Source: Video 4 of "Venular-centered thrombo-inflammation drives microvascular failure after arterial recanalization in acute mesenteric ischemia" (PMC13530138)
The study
The authors clamp the superior mesenteric artery of anaesthetised C57BL/6J mice for 60 min, remove the clamp and follow the animals for another 60 min. Sham mice have the abdomen opened without clamping. They film small mesenteric arterioles and venules downstream of the artery in the living animal, and also measure blood markers and gut damage.

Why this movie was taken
It is one of four intravital recordings showing blood and labelled cells in these vessels. It is a single greyscale fluorescence view from a macroscope with a CMOS camera. The label is probably rhodamine 6G, injected intravenously, which marks platelets and leukocytes (brighter means more label), but the file does not confirm this. Recordings were 10 s long, made before clamping and every 20 min during occlusion and after clamp removal. Which time point, which treatment and which vessel type this file shows is not stated. The file has 51 frames; no clock is printed. Scale bar 100 µm.

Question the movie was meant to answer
How do blood and labelled cells move or collect in the mesenteric vessel, and does this change during the recording?

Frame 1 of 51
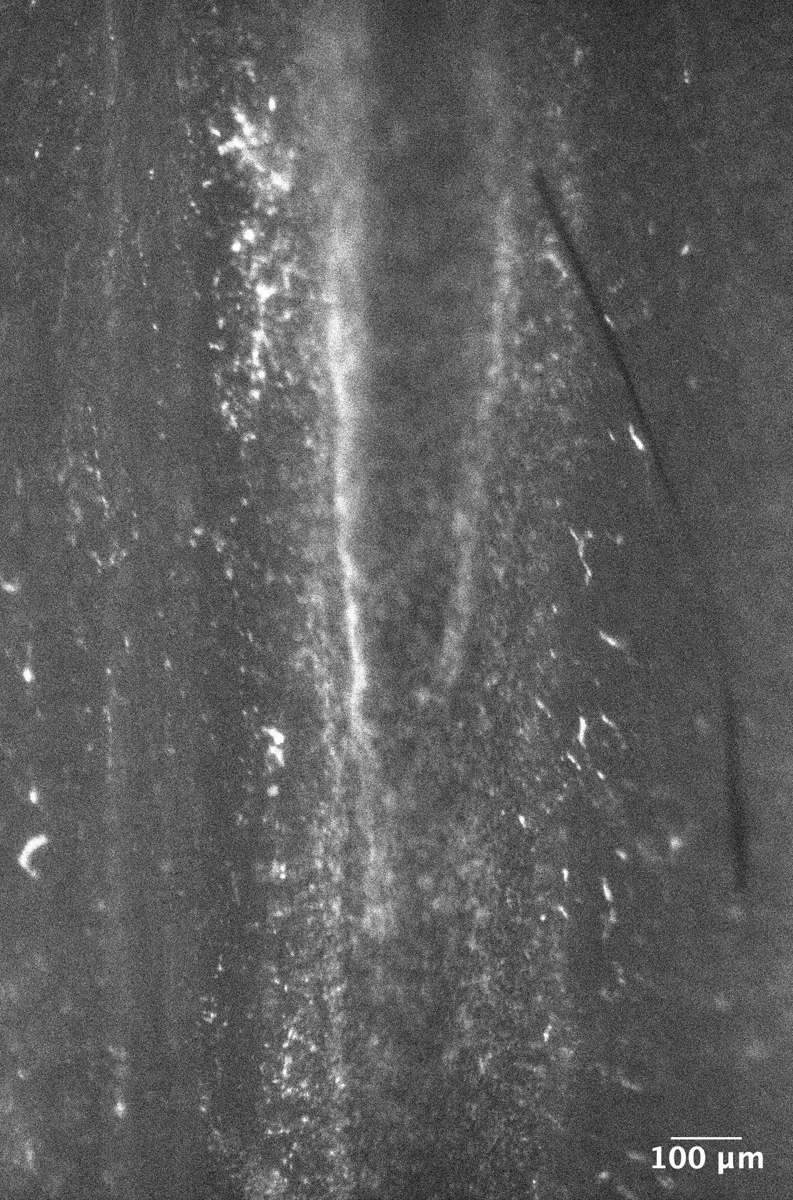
The mesenteric microcirculation carries blood between the superior mesenteric artery and the gut wall, with arterioles feeding the capillaries and venules draining them. Red cells normally crowd the axis of a vessel, platelets are pushed toward its edge, and leukocytes roll and stick mainly in venules. Clamping the artery removes the driving pressure; reopening it restores flow but, in other ischemia models, also activates endothelium, leukocytes and platelets. The recording asks whether labelled cells here keep moving, slow down or collect.

In this frame, labelled material is concentrated in two long strands that flank a dimmer core about 200 µm wide and draw together along the vessel axis; one is strong and continuous, the other fainter and ending partway. If the label is rhodamine 6G, they are probably platelet- and leukocyte-rich layers near the wall beside a red-cell-rich core, though cells stuck to the wall or converging streams would look similar. Many separate bright spots and clusters lie alongside, perhaps adherent leukocytes or labelled cells of the perivascular tissue, and the elongated bodies farther out are probably resident connective-tissue cells.

One still cannot show whether blood is flowing, and the vessel type and ischemic stage remain open. Displacement of the strands' texture against the stationary spots will be the test.

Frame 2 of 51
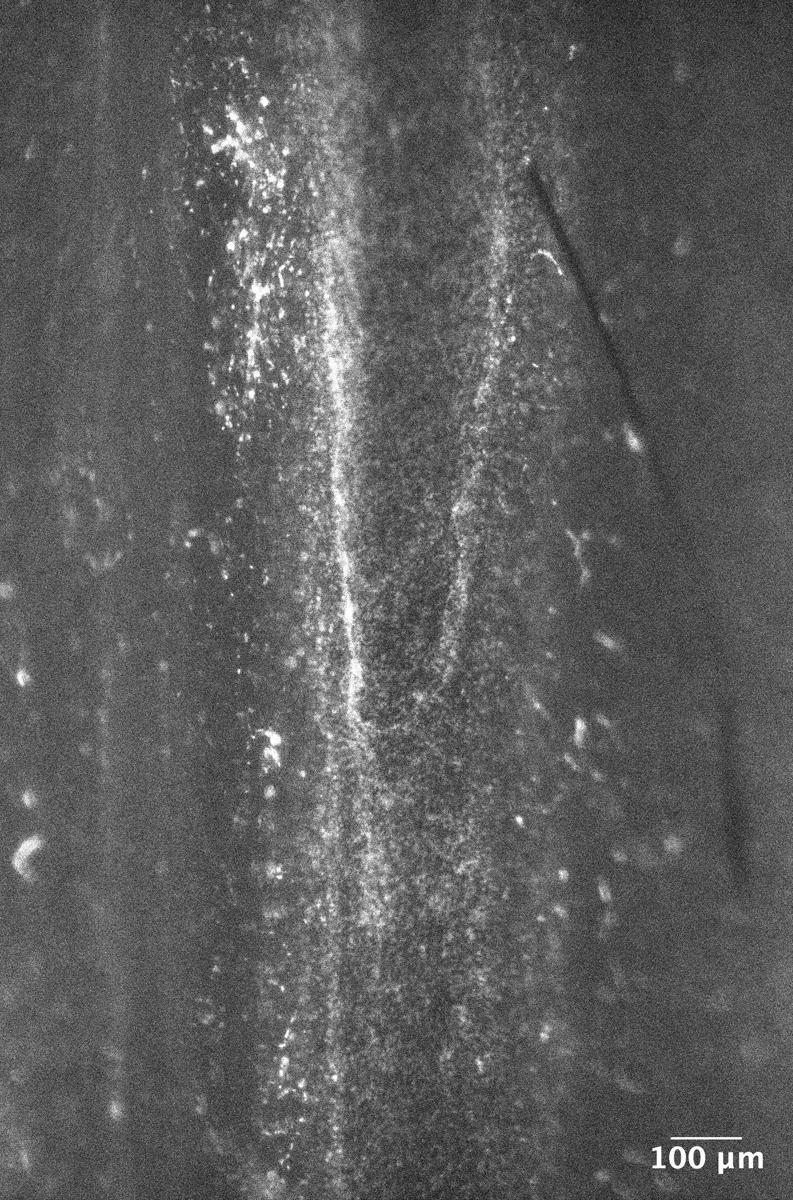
The vessel and its surroundings have probably moved a little through the focal plane, as breathing or gut motility would cause: the elongated cells beside the vessel blur while the labelled material within it becomes finely granular. The brightening and new detail are therefore not evidence that cells have just arrived.

The sharper view shows the two strands approaching each other through a faint curved band, nearly closing off the dim core, with granular material on both sides of them. This weakens my earlier wall-layer reading: the strands may instead be boundaries inside a wider lumen, where labelled-cell-rich blood meets label-poor, perhaps red-cell-rich, blood, or the edges of a deposit.

Both strands keep their bends and ends over roughly 0.2 s, and the grains look dot-like rather than streaked. That would fit slow or halted blood, but a steady flow pattern could also hold this outline, and fast cells could be replaced between frames. No directed transport or new adhesion can be established yet.

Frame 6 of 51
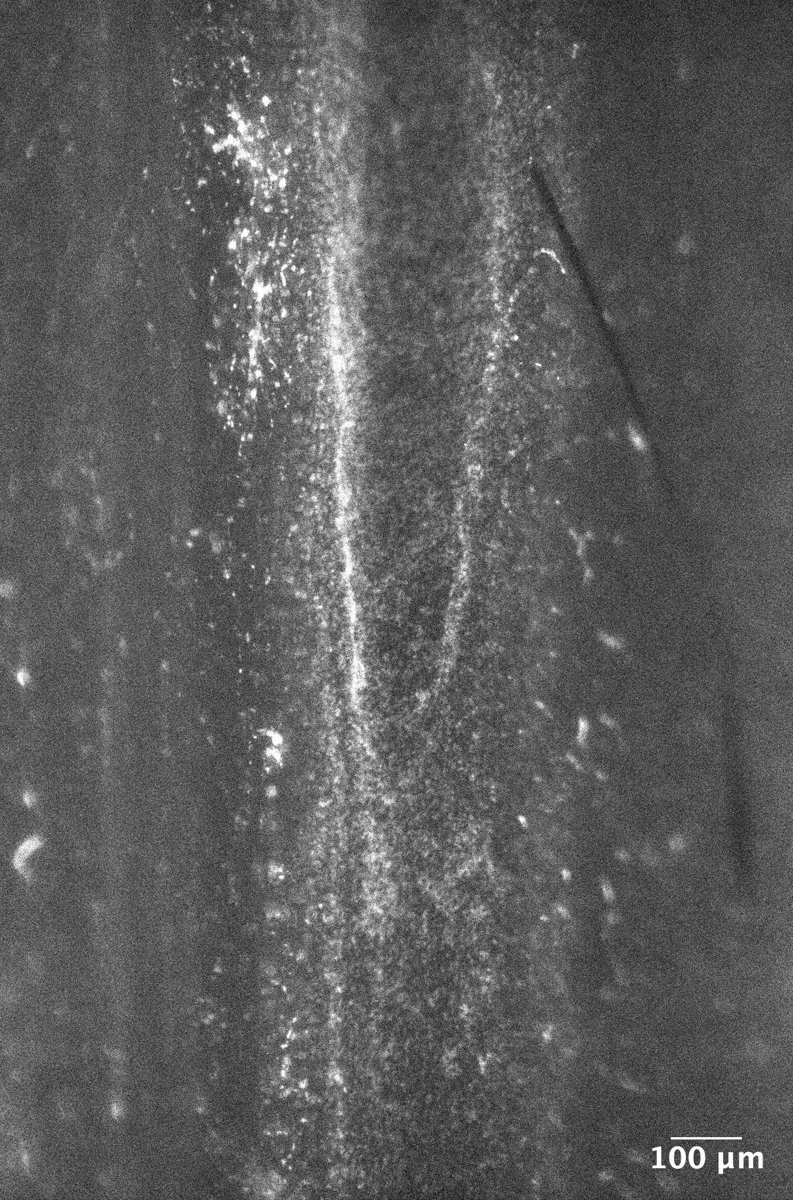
Labelled blood is moving slowly past a core that stands still. Over about 0.8 s the grains shift together, relative to the stationary perivascular cells, from the vessel beyond the core's closed end toward that end and on along both strands. They creep at roughly 10–30 µm/s within the strands and run at about 70–100 µm/s in the granular lanes between the strands and the vessel's sides, while the sparse grains inside the core keep their places. The closed end therefore faces upstream, and the stream divides around it.

This favours the deposit reading: the core is probably a retained mass, such as red-cell-rich clot or packed stagnant red cells, with labelled platelets and leukocytes sliding along its surface. In stroke thrombi, red-cell-rich regions are bordered by platelets and leukocytes (PMC8384252), but nothing here labels red cells or fibrin. Such slow flow explains why the grains look dot-like rather than streaked. The fainter strand is reworked by these moving cells and runs more smoothly by now. The bright clusters beside the vessel show no growth or detachment.

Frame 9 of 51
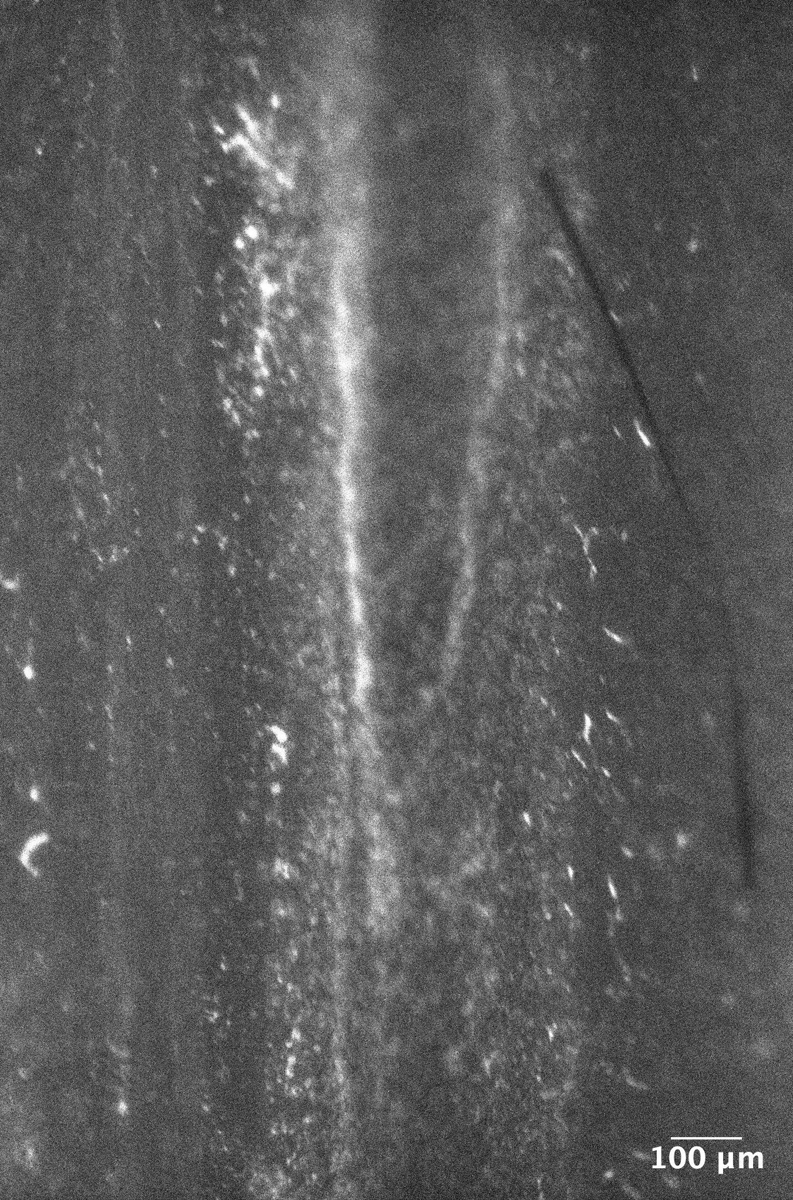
The tissue has probably swung back through the focal plane, as in frame 1: after holding steady through frame 8, the perivascular elongated cells sharpen while the granular blood blurs into a haze. The roughly 1.6 s between the two similar states could reflect breathing or gut motility, but a single recurrence cannot establish a rhythm. The loss of grains therefore does not mean that labelled cells have left.

Before this shift, the labelled blood kept flowing from the vessel beyond the core's closed end and past both strands, slowly beside the core and several times faster toward the vessel's sides, at about 90–110 µm/s. The sparse grains within the core and the bright cells beside the vessel held their pattern. The core is therefore probably a stationary mass that retards the blood touching it.

Both strands remain visible as smooth bands when the focus changes, so they probably extend through some depth of the lumen, as a label-rich coat over a rounded mass would. Neither strand clearly lengthens, and no new adhesion is evident.

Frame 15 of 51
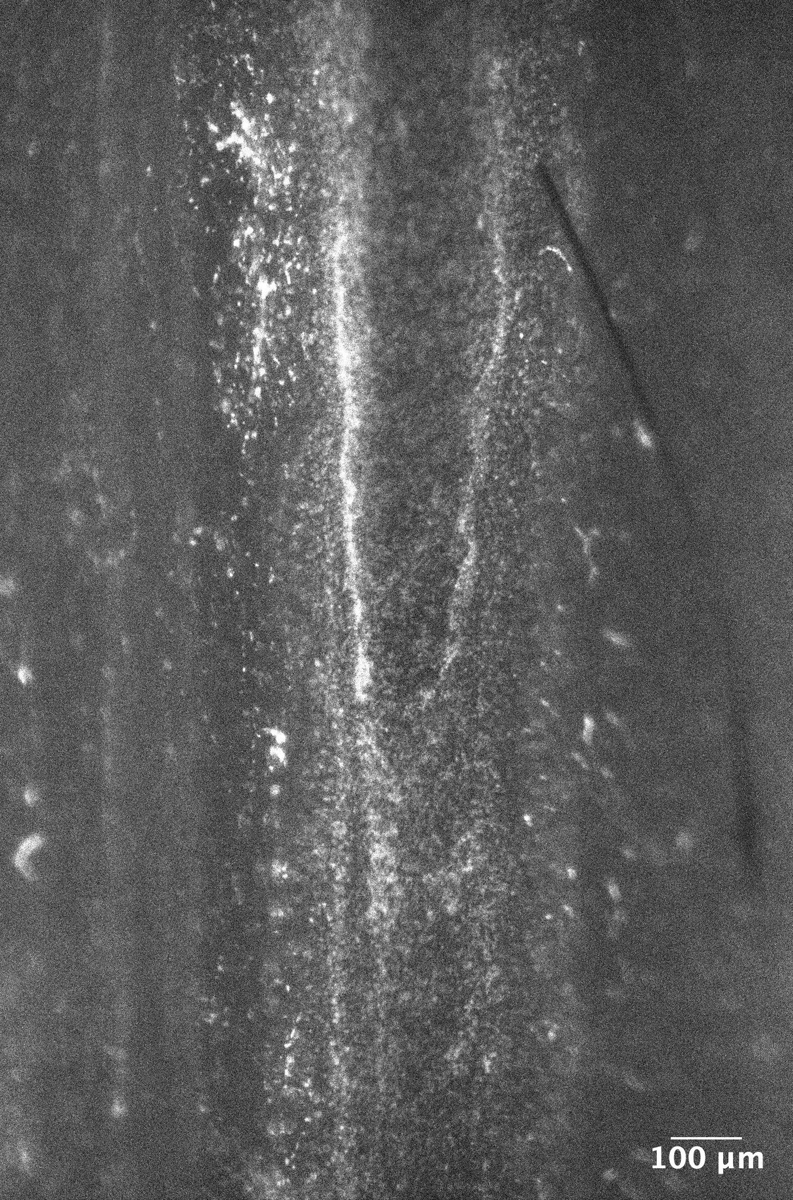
Labelled blood keeps streaming around the stationary core, and its passage is reworking the fainter strand. From the frame after the last note onward, the granular lumen returns to focus and stays there for about a second, so the focal excursion was brief, as a breath would produce; the returning grains are not new arrivals.

Within this steadier period, grains again move toward the core's closed end and past it, at roughly 20–35 µm/s along the strands and 65–100 µm/s nearer the vessel's sides. The fainter strand becomes more kinked along its middle, and the slope above it slides downstream while the neighbouring bright cells keep their pattern. It is probably a layer of labelled cells dragged along an uneven core surface. The stronger strand keeps its outline but its contents also move, so it is not a fixed deposit. Its lower end draws back only slightly, and retained platelets or leukocytes remain possible there.

The clustered cells beside the vessel stay nearly as sharp when the focus changes, so they probably span several depths, along a curved wall or in surrounding tissue. They do not visibly accumulate or detach.

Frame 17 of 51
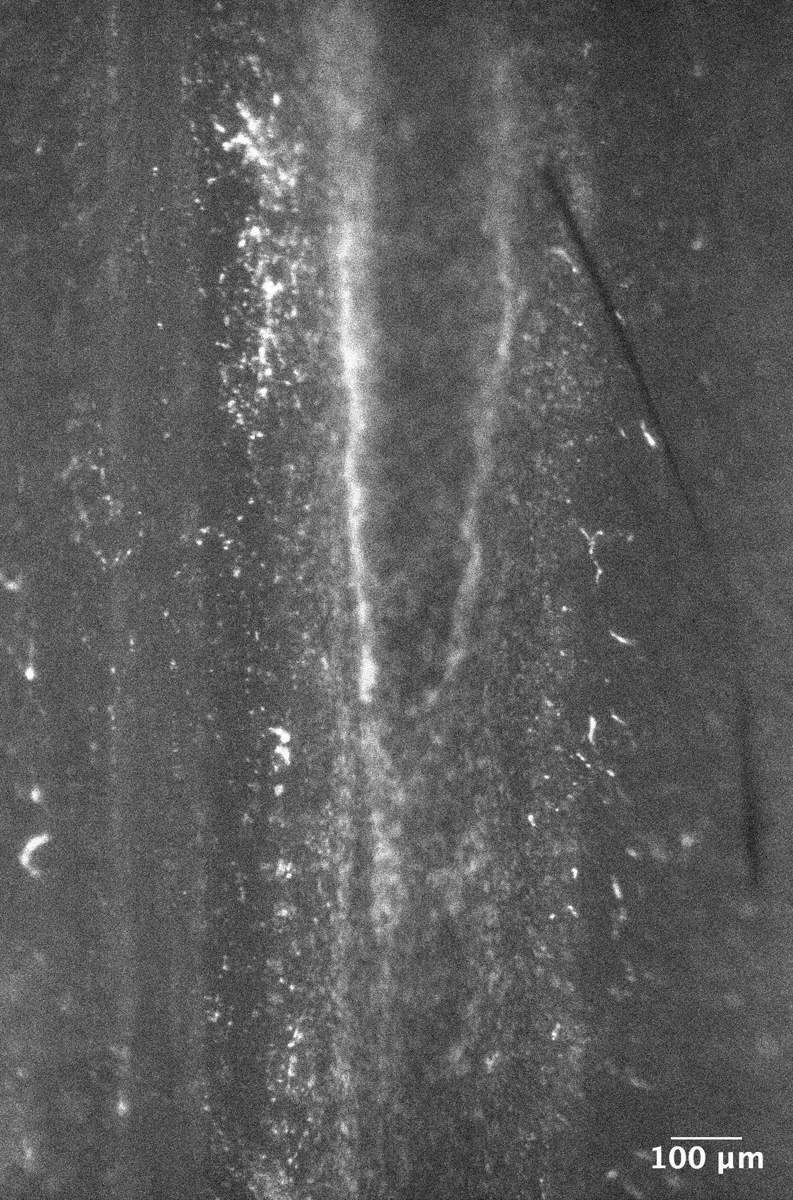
The mesentery has probably swung through the focal plane once more with a breath, while the blood pattern persists. The elongated and branched cells beside the vessel sharpen and the luminal grains smear into haze, as around frames 1 and 9. Three such states about 1.6 s apart make a regular rhythm more likely, near 38 per minute. Short swings separated by longer still periods suit slow breathing under anaesthesia, though gut contractions could run at a similar rate, and a much faster heartbeat could mimic it when sampled only five times per second.

Both strands shift a few micrometres sideways together with the neighbouring cells, so this movement belongs to the tissue rather than to flow, which cannot be read while the grains are blurred. The strands' main bends and the stronger strand's blunt end survive, giving no sign of sudden clearance or growth. Many of the clustered cells stay sharp while the grains blur, which again spreads them over several depths.

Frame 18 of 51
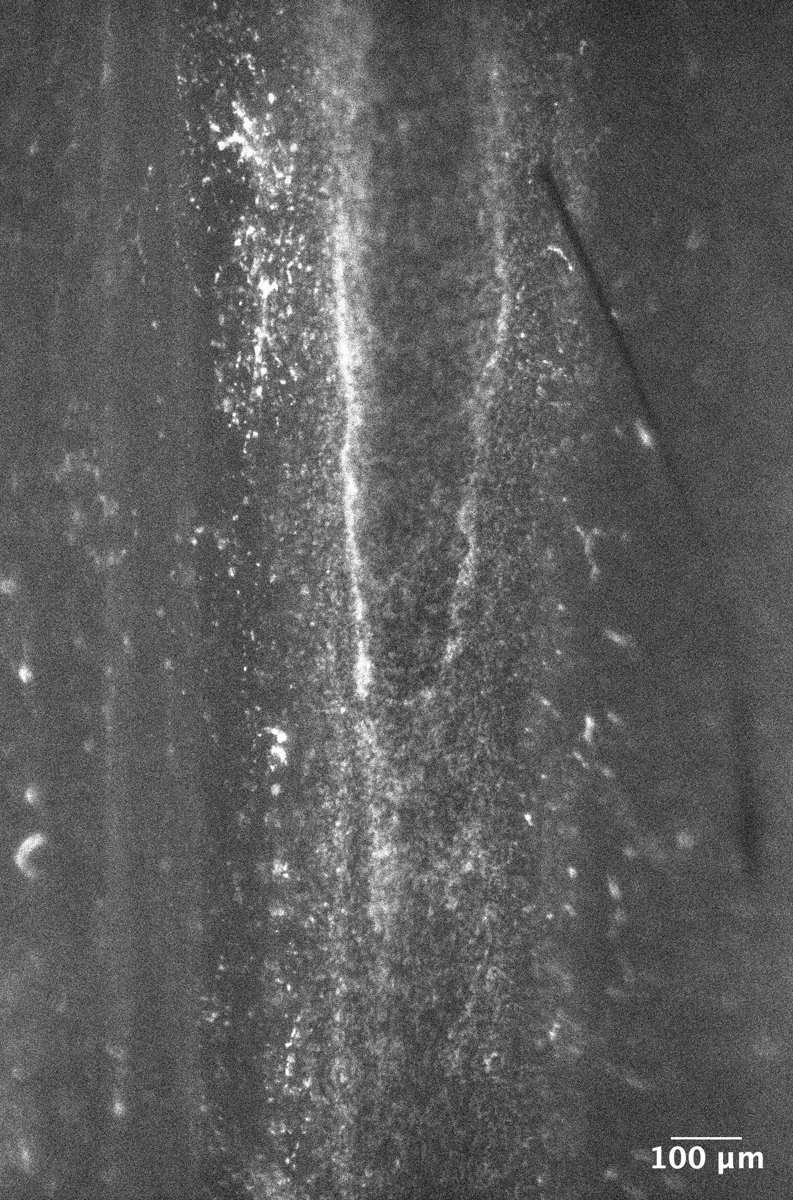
The mesentery has probably swung back from its breathing excursion within about 0.2 s, returning the labelled blood to focus without any sign of new cells arriving. Grains reappear across the lumen as the branched and elongated cells beside the vessel blur again. Both strands and these cells move back sideways together by several micrometres, so that displacement is tissue motion. This quick return supports brief breaths separated by longer pauses.

The fainter strand regains its beads and keeps its main mid-length bend, but its upper part seems to lean more toward the core. That could be the label-rich layer being dragged along an uneven core surface, as in the preceding steady period, or a slightly different depth of an inclined surface; one frame across a focus change cannot separate them. The stronger strand's blunt end stays close to its place, consistent with labelled cells held at the upstream end of the core. The bright cluster beside the vessel neither grows nor sheds cells. Flow cannot be measured across the refocusing, but nothing suggests that it has stopped or reversed.

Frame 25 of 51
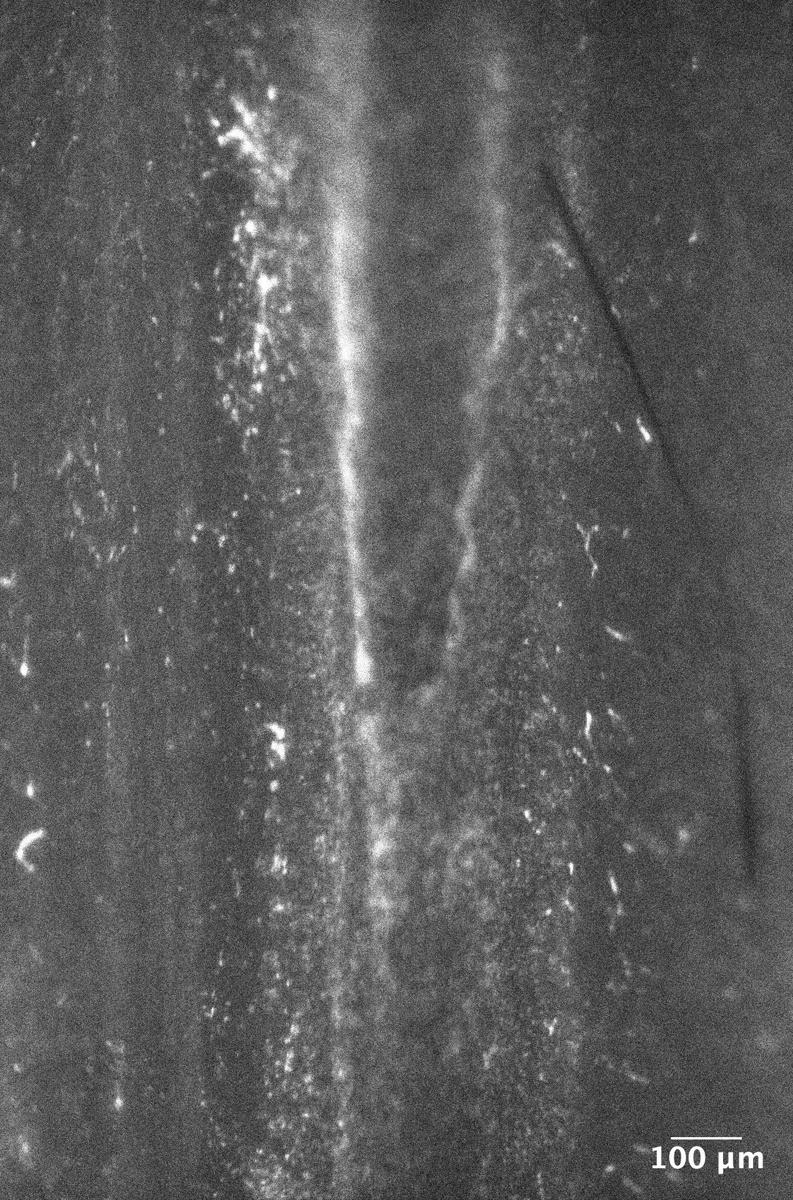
The mesentery has probably gone through a fourth breathing excursion, while labelled blood kept flowing around the stationary core. Six frames of steady focus ended within one frame in another luminal haze, this time with a shift of about 6 µm along the vessel rather than sideways. With earlier excursions at frames 1, 9 and 17, the eight-frame spacing makes a rhythm of about 38 per minute convincing, though it could still be gut motility.

Now, grains over the middle of the vessel blur while many toward its two sides sharpen. The outermost of these were already present in the previous breath and are probably wall or tissue cells; those nearer the strands are replaced and belong to moving blood. The moving blood spans roughly 0.4 mm, so the vessel is much wider than the dim core.

During the steady period, blood approached the core's closed end at about 40–60 µm/s, and several bright knots beyond it held their places, probably retained cells. The stronger strand's blunt end withdrew about 15 µm downstream, opening a gap between it and the granular stripe, while label thickened in the stripe just beyond.

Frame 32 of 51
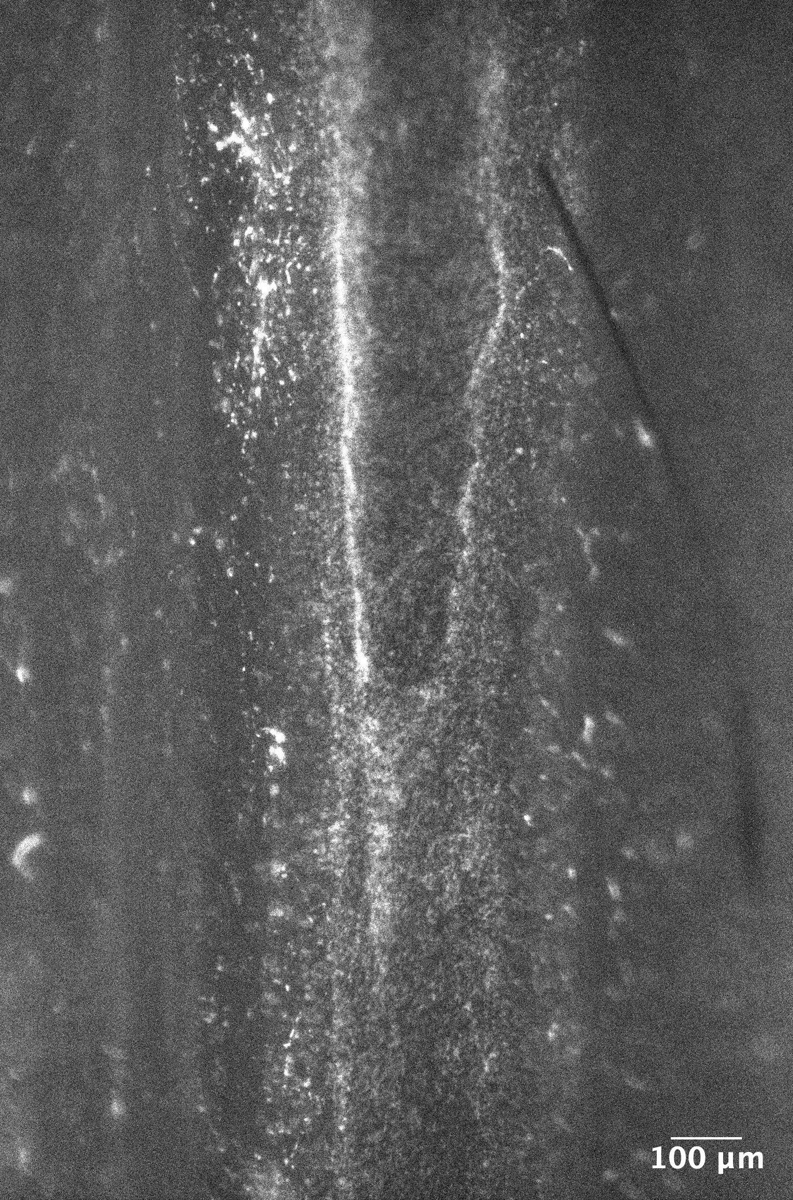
The mesentery rests between breaths here, and blood streaming past the stationary core is still reshaping the layer on its fainter side. After the excursion at frame 25, the luminal grains return within one frame and stay in focus through frame 32, as the eight-frame rhythm predicts. The elongated cells outside the vessel blur slowly over the same period, so the tissue probably keeps settling between breaths rather than lying still.

The fainter strand loses most of its mid-length zigzag and now runs smoothly below one sharper upper bend. That bend slides about 15 µm downstream without any matching shift of the neighbouring bright cells, so the label-rich layer is probably being carried along the core. Fine grains travel the same way, at about 20–40 µm/s by the strands and 65–85 µm/s nearer the vessel's sides.

Beyond the stronger strand's blunt end, labelled material continues to gather toward the core's tip, and one bright knot there blends increasingly with it. This is redistribution by flow more than firm adhesion, which cannot be shown here. The labelled clusters beside the vessel neither grow nor clear.

